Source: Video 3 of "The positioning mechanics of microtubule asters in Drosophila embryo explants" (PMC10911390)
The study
The authors deposit small droplets of cytosol (explants) from Drosophila gnu mutant embryos under oil. In this mutant centrosomes keep duplicating without nuclear division, so explants can hold asters (radial microtubule arrays around a centrosome) without nuclei. They ask what forces position asters, using live imaging, drugs, UV laser cuts and modelling.

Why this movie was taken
It is a laser perturbation of a single aster that had been left to settle. A pulsed UV laser traces an off-centre ellipse around the aster (yellow line, 00:15 to 01:00), cutting microtubules closer to the centrosome on one side. Left panel: no injection (- Colchicine). Right panel: explant given 0.2 mM colchicine, which depolymerises microtubules (+ Colchicine). RFP::β-Tubulin (microtubules) is magenta; Spd2::GFP (centrosome) is green. Yolk droplets, which are autofluorescent, appear as spheres in these explants. Spinning-disk maximum intensity Z-projection, one frame every 15 s; clock in min:s, from -05:00 to 19:45. Scale bar 10 µm.

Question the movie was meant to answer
Does the aster change position after an asymmetric cut, in which direction relative to the ellipse, and does colchicine make a difference?

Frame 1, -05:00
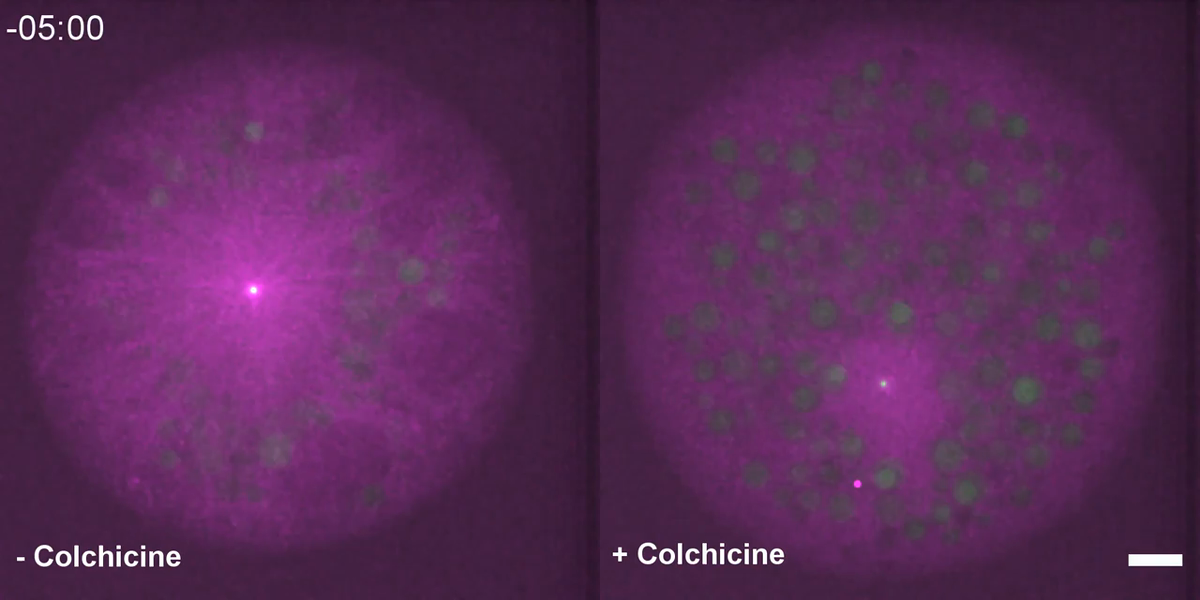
Each explant is a droplet of embryo cytosol with a single centrosome and no nucleus. The centrosome recruits Spd2 and pericentriolar material, nucleates microtubules and anchors their minus ends, while the plus ends grow outward and switch between growth and shrinkage. Such an aster can be positioned by plus ends pushing on the boundary or on surrounding material, or by motors pulling along microtubules on the cortex or on cytoplasmic organelles. Shortening the microtubules on one side should separate these: net pushing would drive the centrosome toward the shortened side, net pulling toward the longer side.

Before the cut, the untreated aster looks settled: its centrosome sits close to the droplet's centre, and tubulin fibres radiate most of the way to the edge, so contact with the boundary is plausible. Yolk droplets are sparse near the centrosome and lie mostly in the outer cytoplasm, perhaps excluded by the dense array.

Colchicine binds tubulin dimers and blocks their assembly. In that explant the centrosome keeps its Spd2 focus but has only a small tubulin halo, without resolvable long fibres, and yolk fills most of the droplet. The drug therefore appears to have acted already. This centrosome lies well off-centre, though one frame cannot show whether it is moving.

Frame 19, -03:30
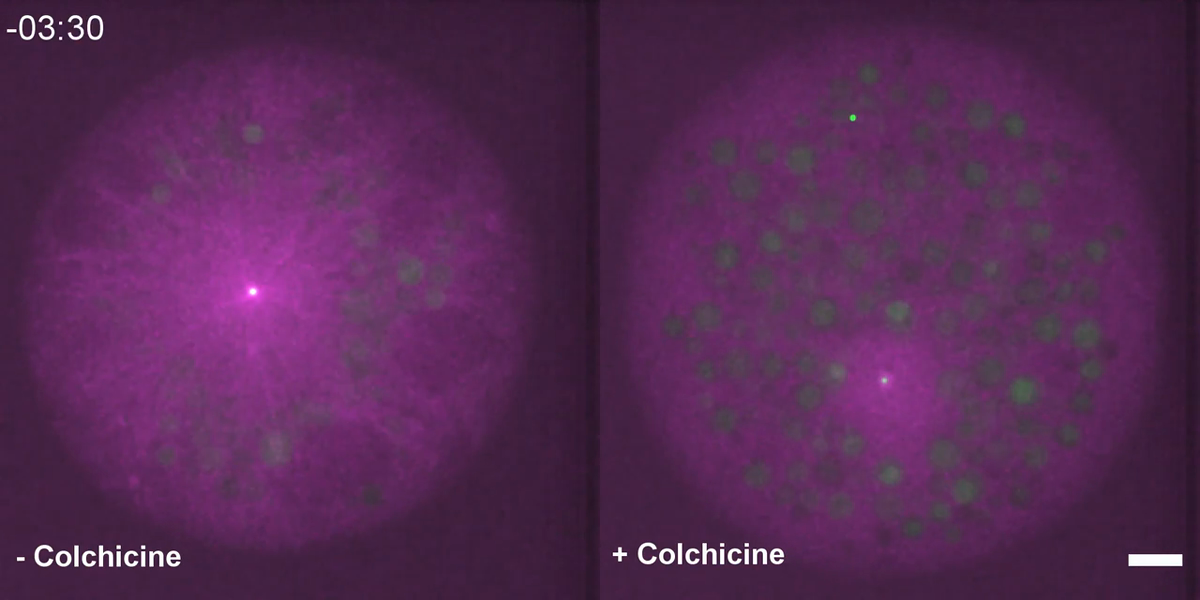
The untreated aster holds its position while the microtubules that make it up keep changing. Its centrosome shifts by only a fraction of a micrometre in 90 s, yet the tubulin fibres around it differ from frame to frame: a denser brush beside the centrosome strengthens for several frames, then fades. This fits dynamic instability, with individual microtubules growing, shrinking and being replaced, although fibres tilting or sliding could add to the change. Forces on the centrosome probably average out over so many microtubules, but a still centrosome could also mean weak force or high drag. The cut is needed to tell these apart.

In the colchicine explant, the off-centre centrosome moves less than about 1 µm, slightly toward the droplet's middle. Some yolk droplets shift by similar amounts, so slow cytoplasmic drift could explain it. The tubulin halo neither regrows fibres nor disappears, suggesting that the drug's effect has levelled off. Both explants therefore give a nearly stationary baseline before the cut.

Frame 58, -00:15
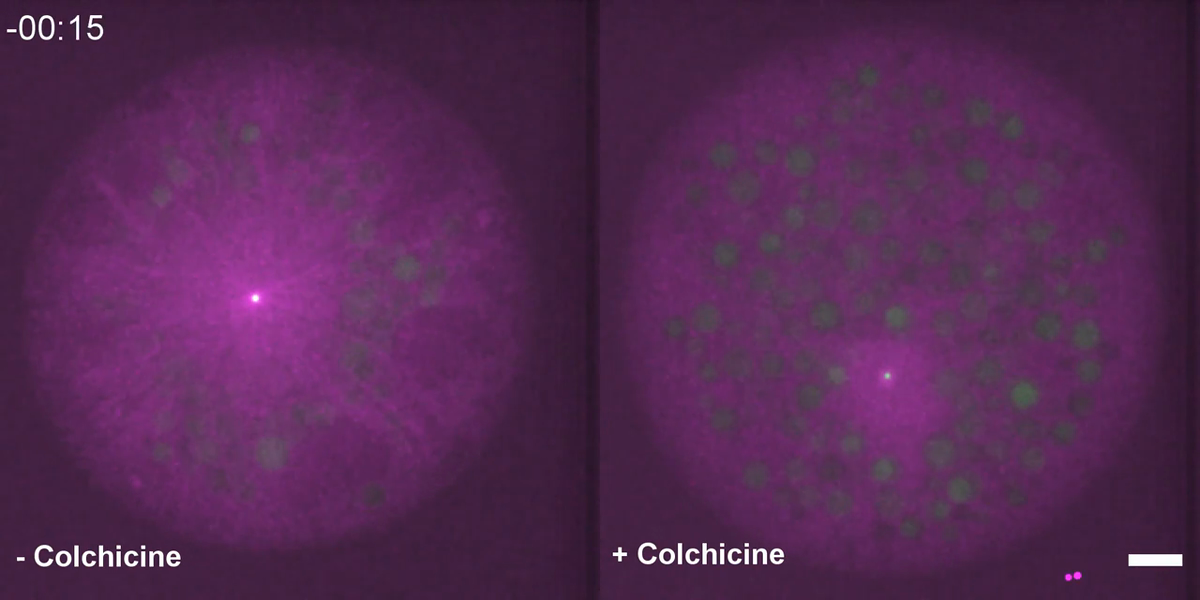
The untreated aster stays close to balanced until just before the cut. Its centrosome creeps only about 1.3 µm in just over three minutes, roughly 0.4 µm/min, without jumps. The motion runs mostly sideways and brings it only slightly closer to the droplet's centre, while nearby yolk droplets shift in different directions, so neither strong recentring nor uniform drift of the cytoplasm explains it. Tubulin fibres still fill the array as individual bundles fade and reappear, so small fluctuating force imbalances or local flow probably cause the creep.

The colchicine centrosome moves about as far, toward the droplet's middle. Several neighbouring yolk droplets move the other way, which weakens my earlier idea of simple shared drift; local circulation or a few residual microtubules remain possible. Its halo persists and still largely excludes yolk, perhaps because short microtubules survive there.

Slow motion therefore does not require a full array, and any response to the cut must exceed this background.

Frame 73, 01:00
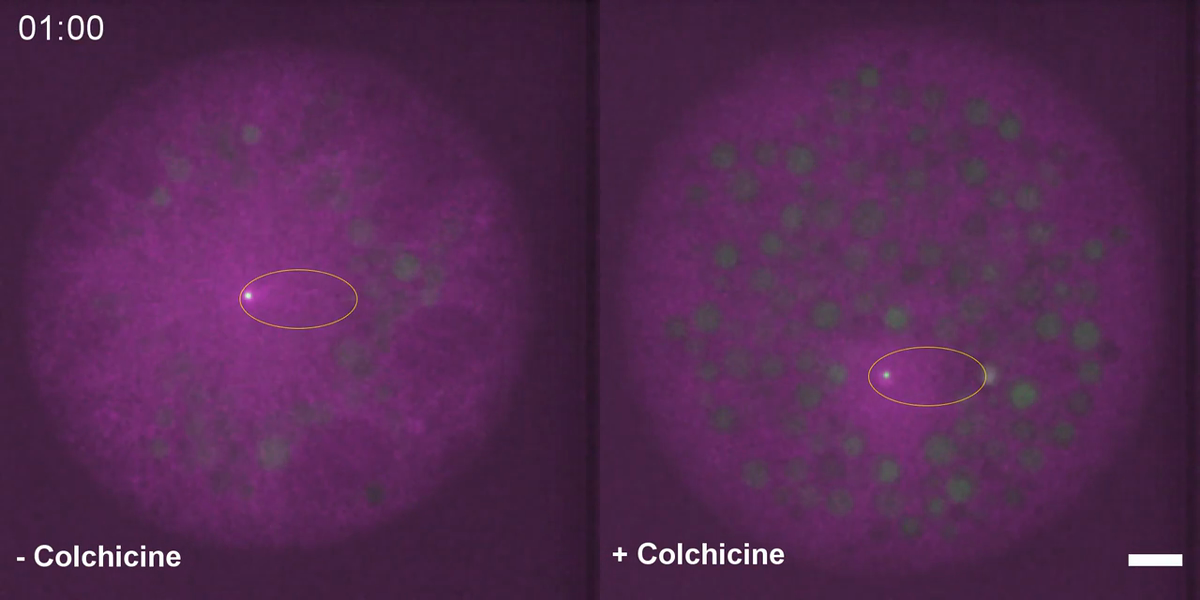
The UV cut breaks the balance of forces on the untreated aster, and its centrosome moves toward the side where the microtubules were shortened. When the cuts start, the ellipse's edge lies only about 2.5 µm from the centrosome on the near side and nearly 20 µm on the far side. By 01:00 the centrosome has closed roughly 1.2 µm of the near gap, about 1.5 µm/min and clearly faster than the earlier creep, while most nearby yolk droplets barely move. This direction favours net pushing, with longer far-side microtubules probably pressing on surrounding material; net pulling predicts the opposite. It is only a short step so far.

The radial tubulin fibres blur into haze and the brightness around the centrosome drops, probably because severed microtubules depolymerise, with some bleaching. Spd2 stays focused, so the centrosome itself survives.

In colchicine, a similar cut moves the centrosome by only about 0.2 µm, arguing against a laser-driven flow. A bright spot at the ellipse's far end is probably laser damage to yolk.

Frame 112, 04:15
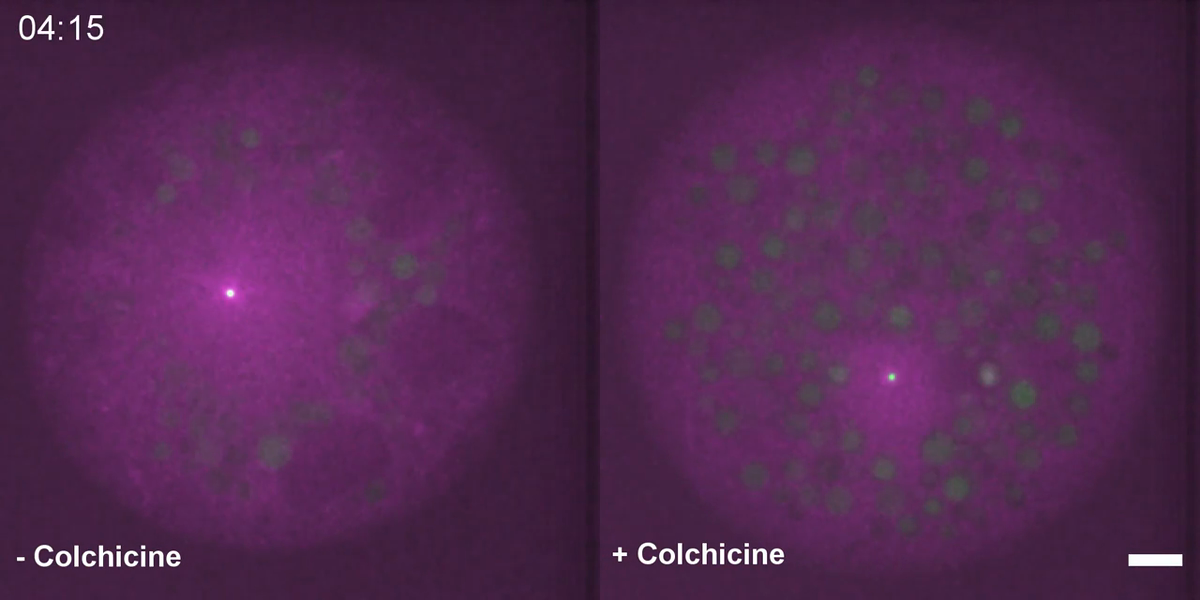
The untreated aster keeps moving toward its shortened side, then stops while its microtubules begin to regrow. The centrosome travels about 2.3 µm in the first minute after the cuts, crossing the ellipse's near edge, slows from about 02:15 and is nearly still by 03:30, only about 1 µm farther on. Nearby yolk droplets shift little, and several ahead of it move the opposite way, so bulk flow cannot easily explain this. The sustained movement strengthens the case for net pushing by the longer far-side array.

Tubulin brightens again around Spd2 within about a minute of the cuts and short radial fibres reappear, consistent with nucleation and plus-end growth. Regrown near-side microtubules may meet resistance and restore balance. Yet far-side fibres also fade into haze by about 03:30, so the push itself may have run down. The aster now lies farther from the droplet's centre, with no recentring yet.

In colchicine, the centrosome drifts only about 1 µm, away from the ellipse's near edge, at its pre-cut speed but no longer toward the droplet's middle. Its tubulin halo does not brighten and forms no long fibres. Spd2, however, strengthens by about 40% there and 25% in the untreated aster. Centrosomes therefore appear to recruit this scaffold protein with or without a full array.

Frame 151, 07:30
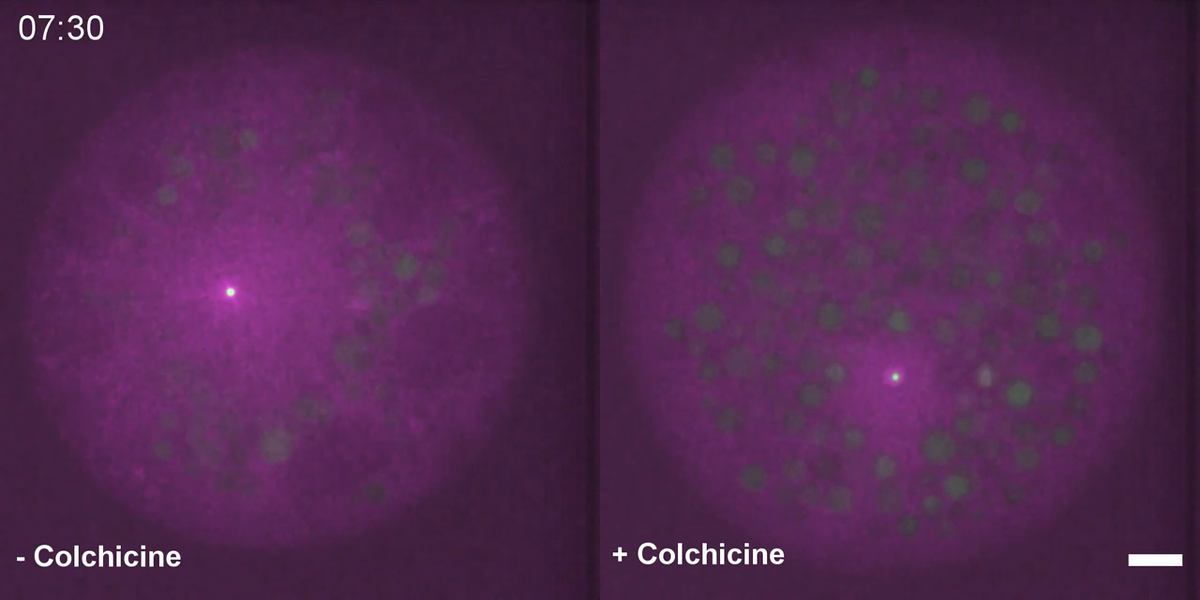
The untreated aster has stopped moving while its array continues to rebuild, so the forces on it are probably close to balance again at a new off-centre position. The centrosome's net displacement is only about 0.2 µm in more than three minutes, with small sideways wobbles, and it stays 9 to 10 µm from the droplet's centre. From about 05:00, tubulin fibres become clearer around Spd2 and in the cytoplasm on the previously shortened side, as expected if new plus ends are growing outward. Because the aster had nearly halted before these longer fibres were clear, they can help hold it there but are not shown to have stopped it. The lack of recentring suggests that any centring force is weak or opposed by drag, or that the array is still too short to sense the boundary.

The untreated centrosome gains about another 15% of Spd2, so its scaffold keeps growing while it is stationary.

In colchicine, the centrosome drifts about 0.7 µm the same way as before. Neighbouring yolk moves less and in mixed directions, so local flow explains little of this. Its Spd2 signal levels off, and its halo still forms no long fibres.

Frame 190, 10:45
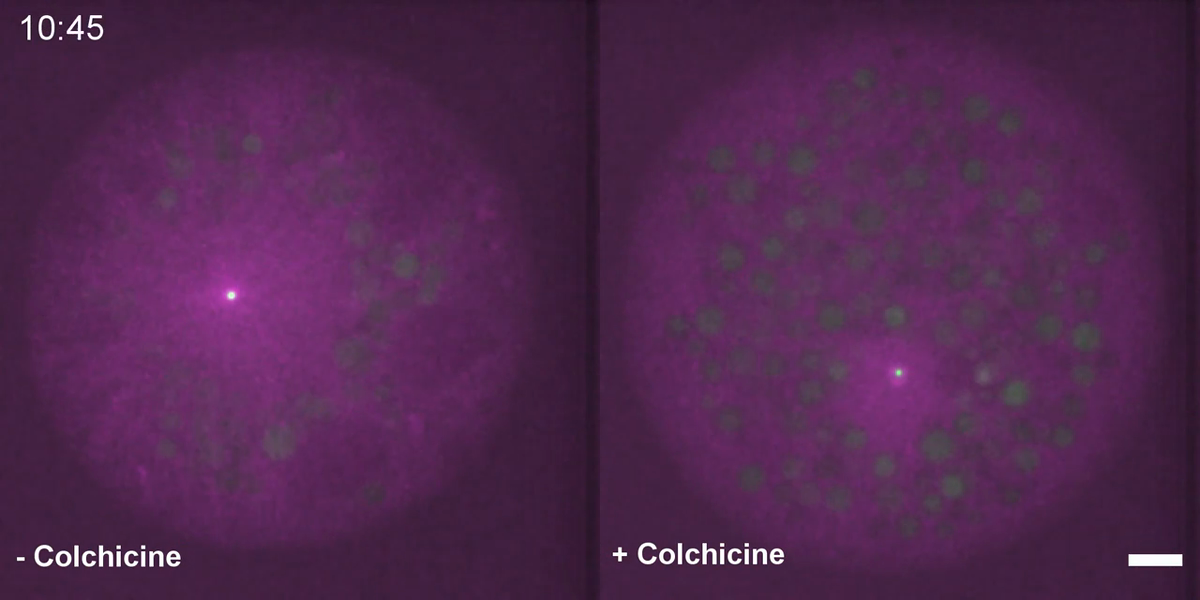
The untreated aster stays parked off-centre while its array rebuilds almost out to the droplet's edge, mainly on the side that had been cut short. Its centrosome shifts about 0.7 µm, mostly by 09:00 and mainly sideways, and remains between 9 and 10 µm from the droplet's centre, so this resembles the pre-cut creep more than recentring. By 10:45 fine radial tubulin streaks approach the nearest boundary, although they cannot be traced back to the centrosome. Comparable fibres have not returned on the opposite side, where the boundary is farthest; bleaching may hide sparse ones. This weakens my suggestion that the array is still too short to sense the boundary. Perhaps pushing and drag leave little net centring force, or recentring is too slow to show yet.

The untreated Spd2 signal peaks near 09:00, over a third above its pre-cut level, and begins to fall. In colchicine it has also started to decline. In normal syncytial embryos, centrosomal Spd-2 likewise rises and falls within each cycle, probably driven by a pulse of Polo kinase (PMC9156973); a related pulse is possible here.

The colchicine centrosome moves about 1 µm, partly toward its droplet's middle. One yolk droplet just ahead moves inward by a similar amount, but most neighbours barely move, so local flow is only weakly supported. Its small halo still lacks long fibres.

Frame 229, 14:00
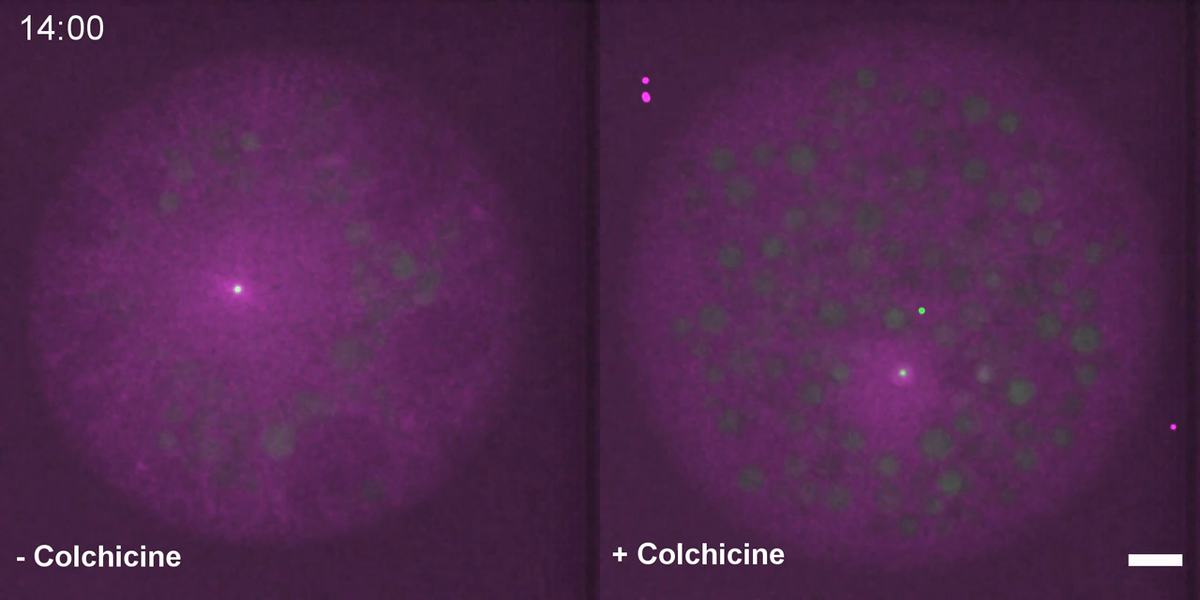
The untreated aster makes its first modest move back toward the middle of the droplet, suggesting that its rebuilt array can now generate a weak centring bias. The centrosome travels about 1.6 µm in just over three minutes, roughly 0.5 µm/min. An inward shift of about 1 µm by 12:15 is followed by a pause, then a mainly sideways shift after 13:15, leaving it about 1 µm closer to the centre. Several yolk droplets on its trailing side move the same way by about 1 µm, while those ahead move slightly the opposite way. Flow of the whole droplet therefore does not explain the motion, but local flow carrying the aster, or yolk dragged along with it, remains possible. Tubulin streaks still extend toward the boundary on the formerly shortened side, so regrown microtubules may be pushing back there. Still, the speed barely exceeds the pre-cut creep, and chance drift remains possible.

Spd2 falls by about 20% on the untreated centrosome and somewhat less in colchicine, faster than yolk autofluorescence fades, so both centrosomes probably lose scaffold.

The colchicine centrosome moves about 0.8 µm sideways, no longer approaching its droplet's middle. Neighbouring yolk mostly stays put, so local flow is a poor explanation. The isolated sharp spot near it is probably detector noise, since similar spots lie outside the droplet, rather than a new Spd2-positive centrosome.

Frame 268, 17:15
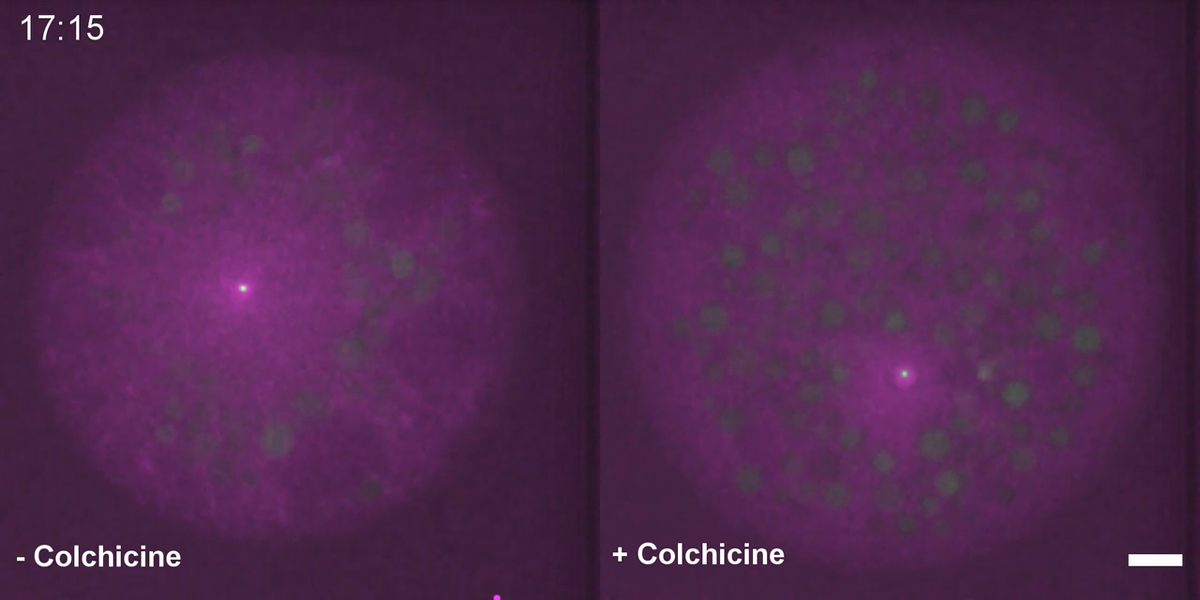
The untreated aster makes a second small move toward the droplet's middle, which strengthens the case for a weak centring bias in the rebuilt array. Its centrosome travels about 1 µm, mostly inward and mostly by 15:30 (about 0.5 µm/min), then nearly stalls, ending roughly 7 µm from the droplet's centre. It has now moved inward by about 2 µm since 10:45, after the cut displaced it by nearly 5 µm. Regrown microtubules probably push back on the nearer side, where the boundary is closest, with drag keeping recovery slow. Two yolk droplets on the trailing side move the same way by about 0.5 µm, but others there move sideways and those ahead mostly move toward the aster, so shared flow is less likely than in the previous step. Tubulin streaks near the closest boundary become fainter, through bleaching or loss of microtubules, so the pushing array is harder to see just as it is invoked.

Spd2 on the untreated centrosome falls by about another 20%, below its pre-cut level, so the centrosome may be losing the scaffold that supports nucleation.

The colchicine centrosome moves just 0.3 to 0.4 µm and grows no long fibres, so this inward move has no counterpart there. The isolated spot near it was gone by 14:15, confirming it was not a centrosome.

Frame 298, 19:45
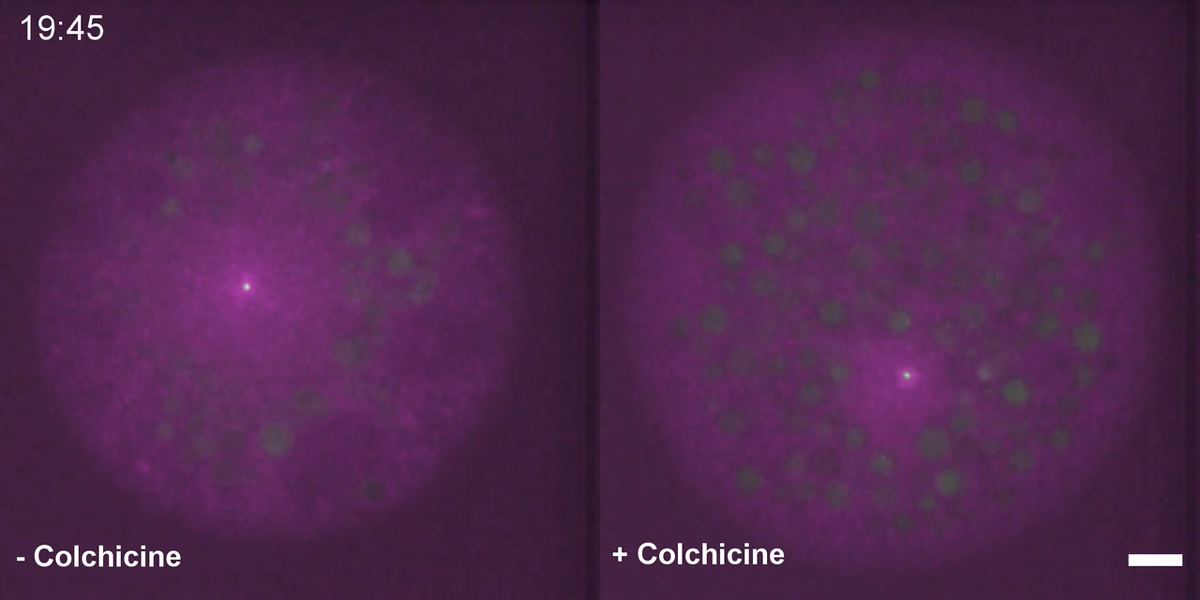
The untreated aster continues its slow inward creep, and a weak centring bias in the rebuilt array remains the best explanation. The centrosome moves about 0.8 µm, mostly inward and mostly by 18:30, ending roughly 6.5 µm from the droplet's centre. Before the cut that distance was about 5 µm, and at its farthest nearly 10 µm, so recovery is real but incomplete. It is also not retracing its path: it lies almost 3 µm from its pre-cut position, partly because it has slipped sideways. Yolk on the inward side moves in mixed directions, which argues against shared flow as the cause. Each inward step is still no faster than the pre-cut creep, so the bias rests on their repeated direction. Radial fibres are now hard to resolve, and Spd2 has dropped to about half its peak, well beyond the fading of yolk, so the aster may be weakening as it creeps.

The colchicine centrosome drifts about 0.5 µm sideways. One adjacent yolk droplet moves the same way by about 0.9 µm, but other neighbours barely move. Its Spd2 has returned to about the pre-cut level. Overall, the fast response toward the shortened side appears only with a full array, supporting microtubule pushing, though each condition shows just one explant.

